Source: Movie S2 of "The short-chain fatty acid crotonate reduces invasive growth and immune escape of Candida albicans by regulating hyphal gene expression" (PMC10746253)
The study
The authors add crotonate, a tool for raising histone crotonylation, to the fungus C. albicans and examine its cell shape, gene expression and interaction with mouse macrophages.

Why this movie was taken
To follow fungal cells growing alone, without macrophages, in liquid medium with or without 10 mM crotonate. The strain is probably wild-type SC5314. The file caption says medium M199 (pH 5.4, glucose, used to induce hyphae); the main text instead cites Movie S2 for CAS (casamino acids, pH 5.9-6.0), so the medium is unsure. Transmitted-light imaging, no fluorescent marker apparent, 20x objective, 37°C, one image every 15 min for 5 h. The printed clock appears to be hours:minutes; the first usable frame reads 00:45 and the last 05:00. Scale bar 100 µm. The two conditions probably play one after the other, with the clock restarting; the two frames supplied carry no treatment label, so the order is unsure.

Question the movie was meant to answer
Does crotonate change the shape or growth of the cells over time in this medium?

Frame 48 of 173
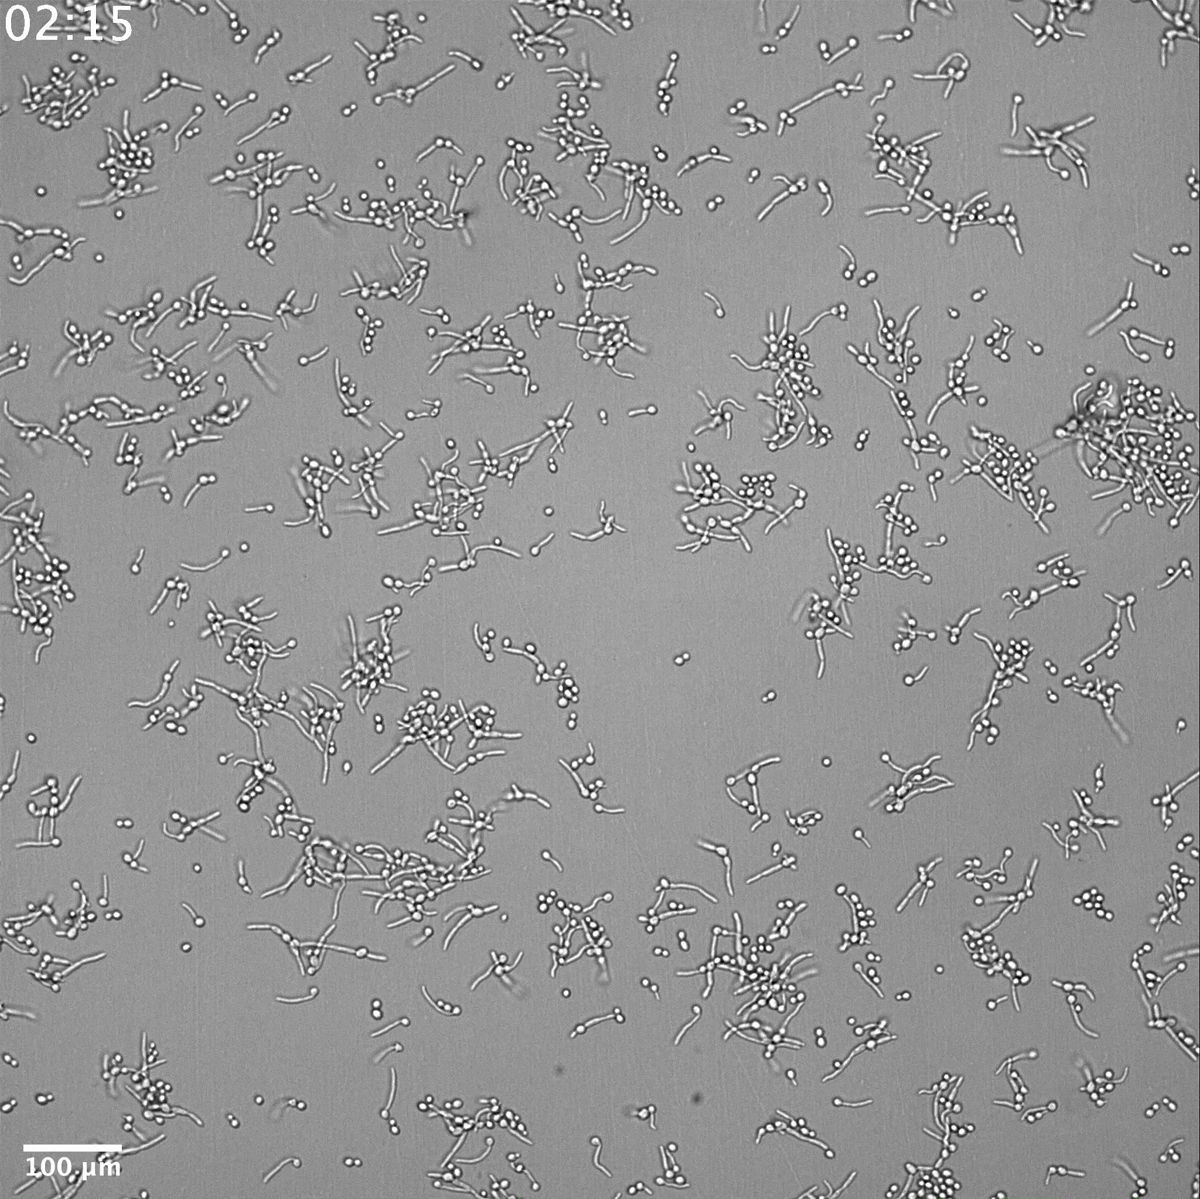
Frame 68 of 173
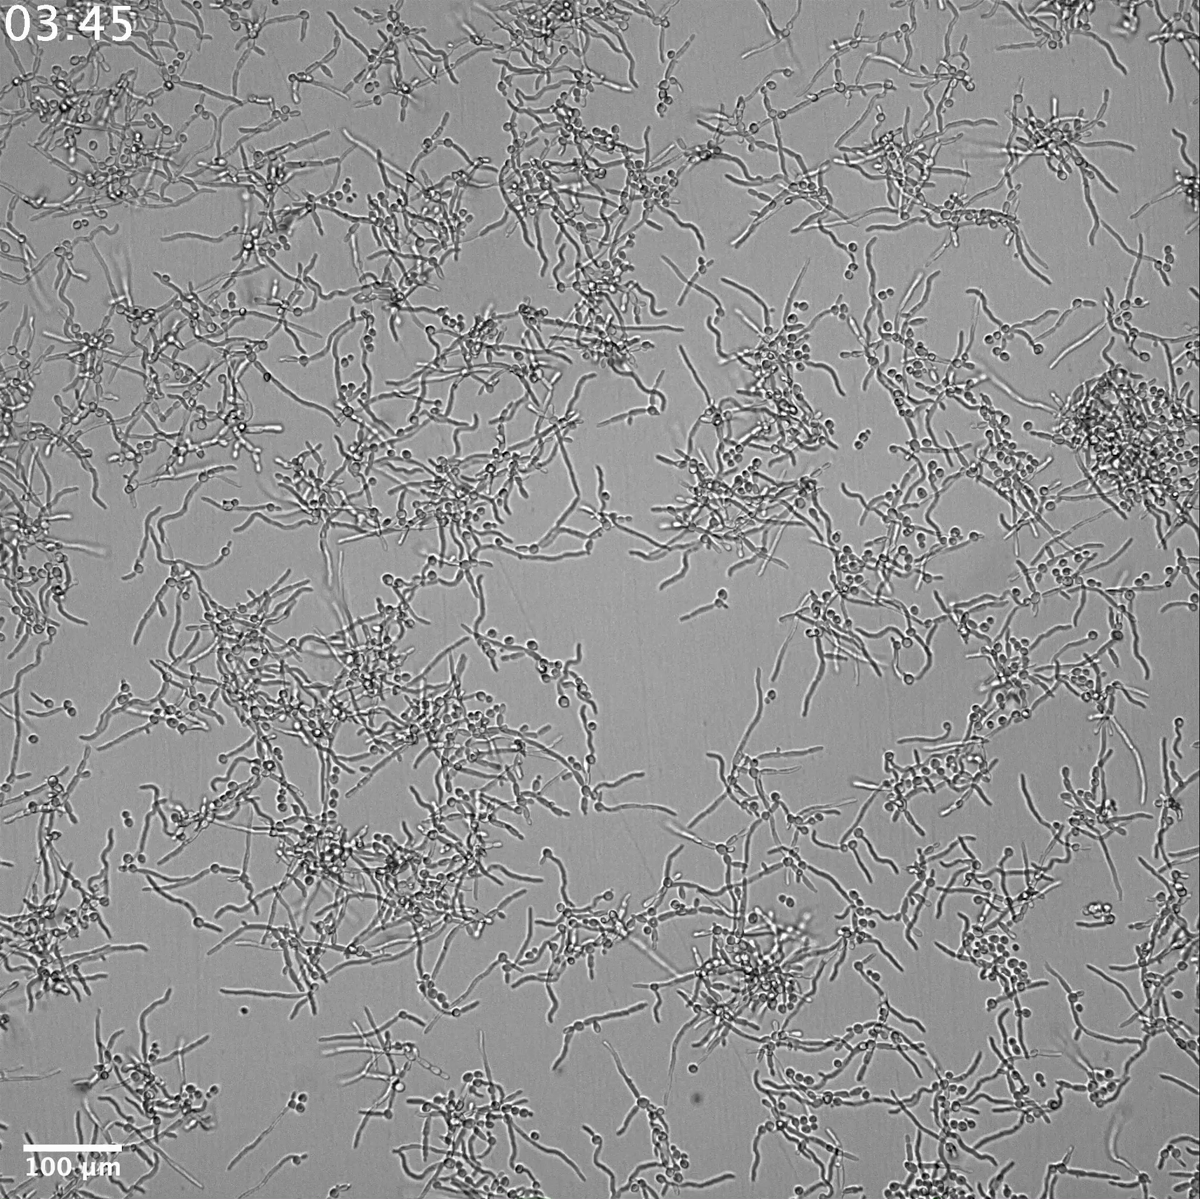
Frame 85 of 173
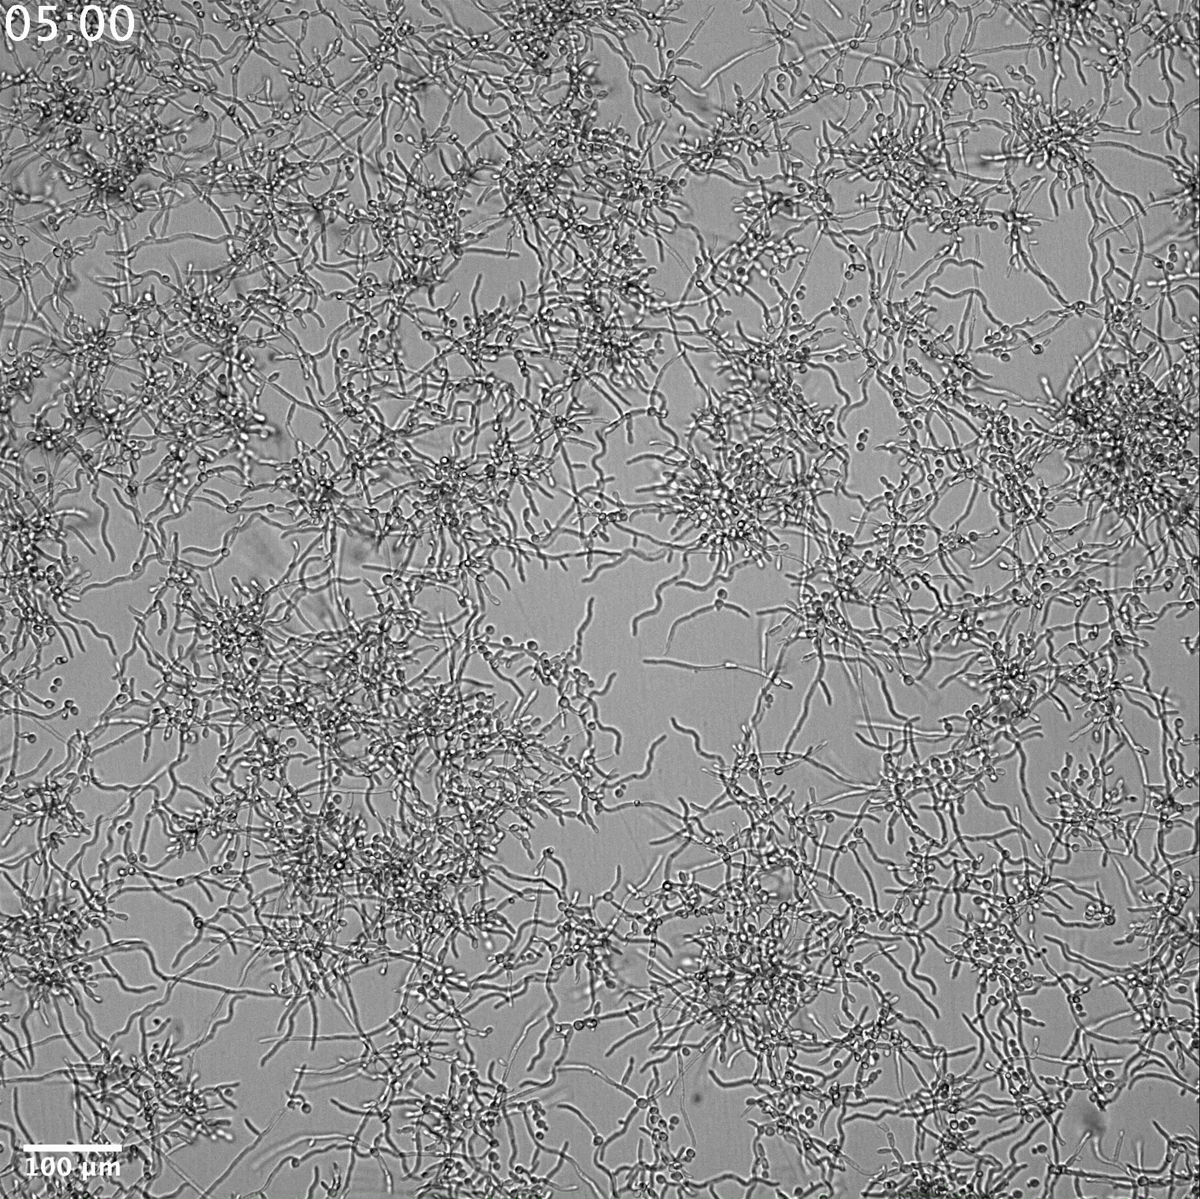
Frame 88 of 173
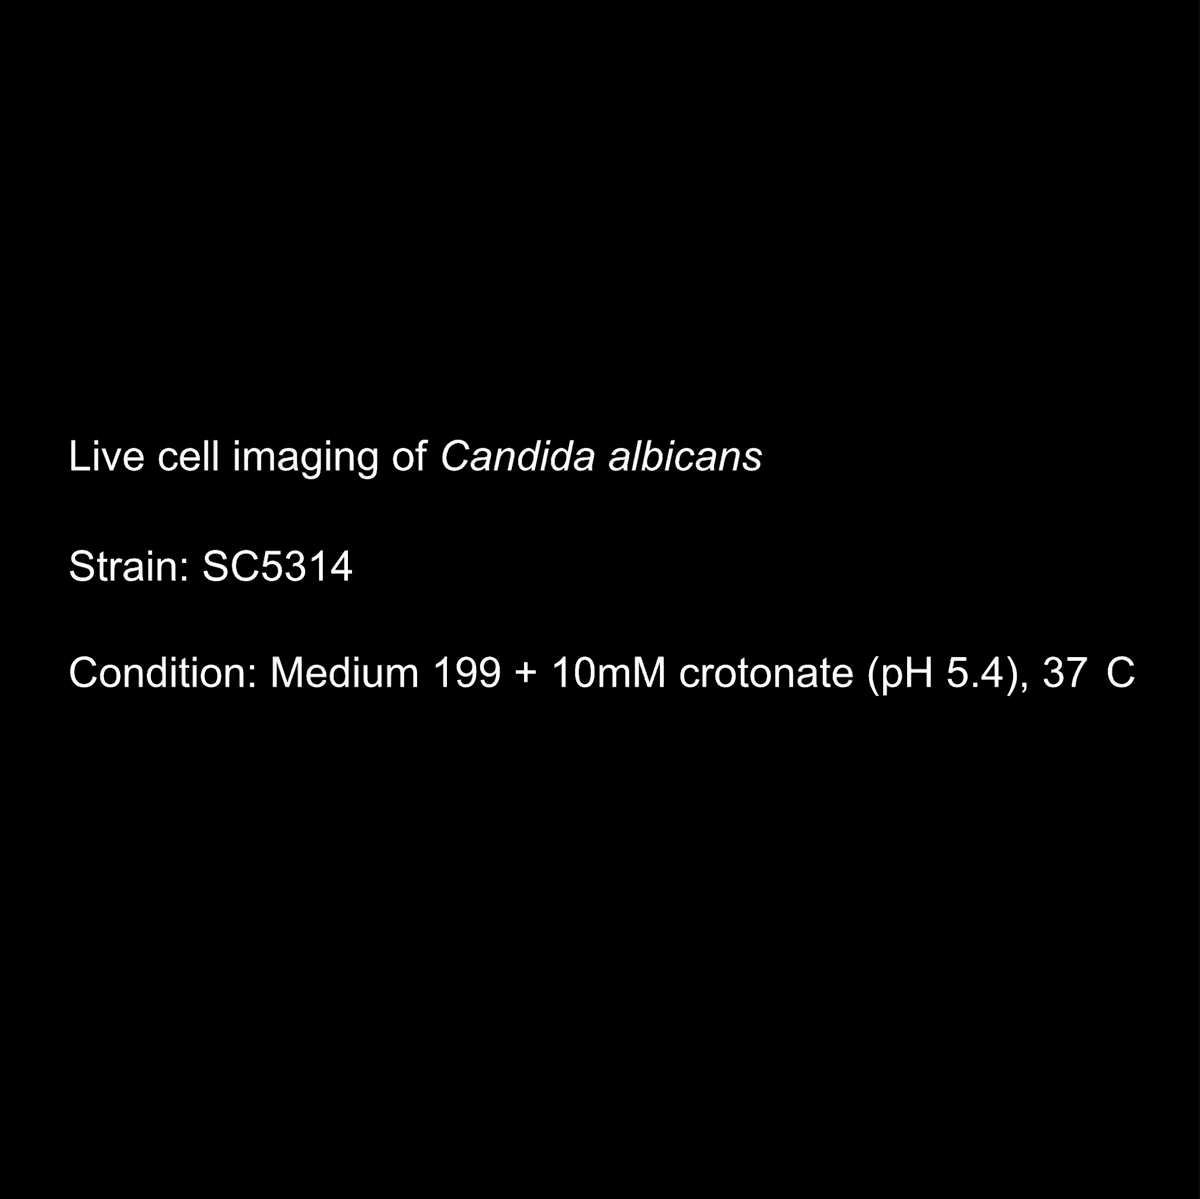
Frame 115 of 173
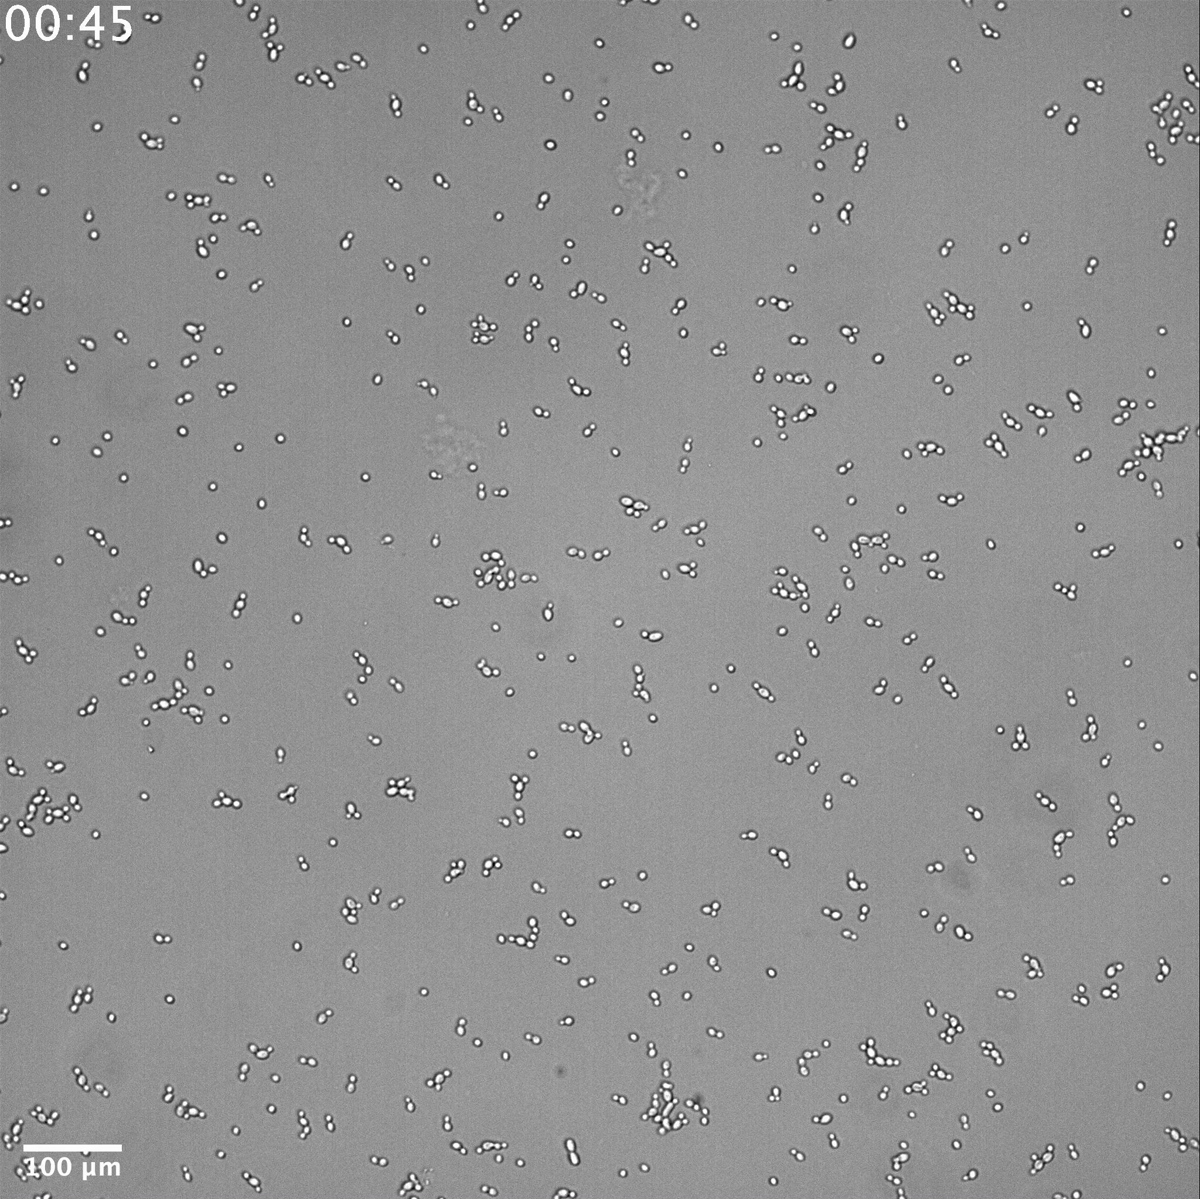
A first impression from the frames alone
Crotonate separates aggregation from anchoring: control cells become fixed as they germinate, treated groups keep moving. Seen: from about 02:15 the control clusters and free filaments keep their positions, whereas treated groups rearrange between time points even when they are large. The notes' region comparison gives over four-fifths in place in the control at 02:00-02:15 and under a tenth with crotonate. Known: Als3 and Hwp1 are hypha-associated adhesins that promote attachment. Inference: crotonate may keep surface adhesins low while cell-cell attachment persists, so attachment to the substrate and to other cells would be separable outputs. Alternatives: short cells have less contact area, or liquid in the treated well was disturbed more; background brightness in that well also falls early, so its liquid surface may have changed.

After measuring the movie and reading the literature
Crotonate-treated Candida clumps without gripping the dish
In this acidic medium untreated Candida cells with germ tubes mostly stay fixed to the dish, while crotonate-treated cells form clumps that keep moving, but whether the lack of germ tubes, the drug itself or a more disturbed well is the cause was not tested.

A Candida cell on plastic can touch its neighbours, the dish, or both. The question is whether crotonate separates the two.

The difference is real in these two wells. From 02:15 on, 0.97 of 79 large control groups kept their place over 15 min, and 0.00 of 59 treated ones did. By patches the control climbs from 0.06 to 0.59 at 02:00-02:15 and about 0.8-0.9 later; with crotonate it never passes 0.11. Overlays show filaments unmoved and treated groups exchanged, and fixed marks rule out a jumping camera. The cores of the largest late treated groups do partly stay.

The cause is untested: there were no beads, no force measurement and no replicate wells. Within the controls, the germ tube is the best predictor. Cells with a straight projection stayed in 52 of 61 cases in M199 and 59 of 65 in CAS; compact cells in 123 of 455 and 102 of 228, and the gap holds at matched size. In RPMI with serum, where crotonate does not stop hyphae, treated cells become fixed as they germinate.

One result goes against a simple rule. In the treated M199 well, projection-bearing cells stayed in only 3 of 38 cases. Many look like short elongated buds, but some are tube-like. Compact treated cells are also looser than compact control cells of equal size in both acidic media, and RPMI cells start looser with crotonate. Either the projections lack adhesins, or crotonate loosens cells in another way, or the treated well was stirred more. Groups tens of micrometres wide move too far for diffusion, so liquid was moving; early control groups moved too.

I hold the germ-tube account at about 60%. It fits the paper's finding that ALS3 and HWP1 stay near yeast level in M199 with crotonate and published forces showing that germinated cells grip plastic far more strongly through Als3. The adhesin step is inferred. In CAS, late treated groups are held 0.74 of 88, so the effect is partial there.

"Separable outputs" says too much: buds that stay joined and collide can build groups without special adhesins. Flow work already counts cell-cell and substrate adhesion apart, and other short-chain fatty acids reduce hyphal attachment. In the text passages and Figs 2, 4, 5 and 6 I found shape and gene results but no attachment result. Beads in both wells, replicate positions and a crotonate-treated nrg1 mutant would decide.

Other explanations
1. The treated well was more disturbed (convection, plate motion): about 30% as main cause, possible contributor anyway. For: groups tens of um wide move about 50-135 px between images, too far for diffusion (inference); illumination falls 145 to 79 in that well; even projection-bearing cells move (3 of 38 held). Against: early control groups also move up to about 100 px and compact control yeasts keep moving, so liquid motion exists in both wells; the CAS control dims too (110 to 43) yet is fixed. Untested without beads.

2. Crotonate loosens cells independently of shape (surface, Ywp1): about 30% as contributor. For: compact cells looser at matched size in both acidic media; RPMI first interval 0.39 against 0.90; YWP1 up in macrophages (Fig. 2C). Against: nascent tubes hide in the control compact class (a check gallery); RPMI cells become fixed.

3. Less contact area of short cells: about 20% as contributor. Against as sole cause: matched large groups 0.97 against 0.00, size-matched small cells within the control. Contact area itself was not measured.

4. Frame, focus or display artefact: <3%; same measure gives 0.9-1.0 elsewhere, fixed marks stay.

5. Crotonate preserves cell-cell adhesins actively: cannot tell; unseparated buds and collisions suffice.

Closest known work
Nearest, opened in passages: PMC7595616. Germinated cells adhere to catheter plastic up to 56.8-fold more strongly than yeast, lost in als3 mutants. Same principle with force measured; no crotonate. 
PMC6707306 (passages): under flow, filamentation is needed for adhesion maintenance and cell-cell adhesion is counted apart from substrate adhesion, so "separable" is already known; mutants, not crotonate; Ywp1 there promotes maintenance.
PMC6586901 (passages): other short-chain fatty acids and acid pH reduce germ tubes and crystal-violet attachment to polystyrene; end-point only.
PMC10343153 (passages): constitutive ALS3 improves adhesion of efg1 mutants.
PMC10746253 (source): shape and genes, no attachment measure seen.
PMC6258133 (abstract only): Ywp1 anti-adhesive.
Left as new: the live record that crotonate-treated groups grow while remaining unfixed, one well per medium. A search for crotonate with adhesion or biofilm gave only the source on crotonate.

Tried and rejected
A strict rule "any projection anchors a cell": rejected by 3 of 38 in the treated M199 well; the first, looser class already gave 0.08 of 123 there and 0.52 of 102 in CAS+crotonate, against 0.71 of 86 and 0.86 of 80 in controls. Unmatched tube-against-compact comparison: median areas 94 and 29 px differ, so replaced by area strata. Camera drift; whole-field registration gave zero shift but may be dominated by overlays and camera pattern, so it carries little weight. Directed drift: mean near zero, but matches beyond 36 px were cut and many are chance, so no speeds or flow direction claimed. Rotation-tolerant tracking re-found only 0-2 of 4-7 groups per pair in M199+crotonate: examples only. Illumination loss as predictor of motion: the CAS control dims too.

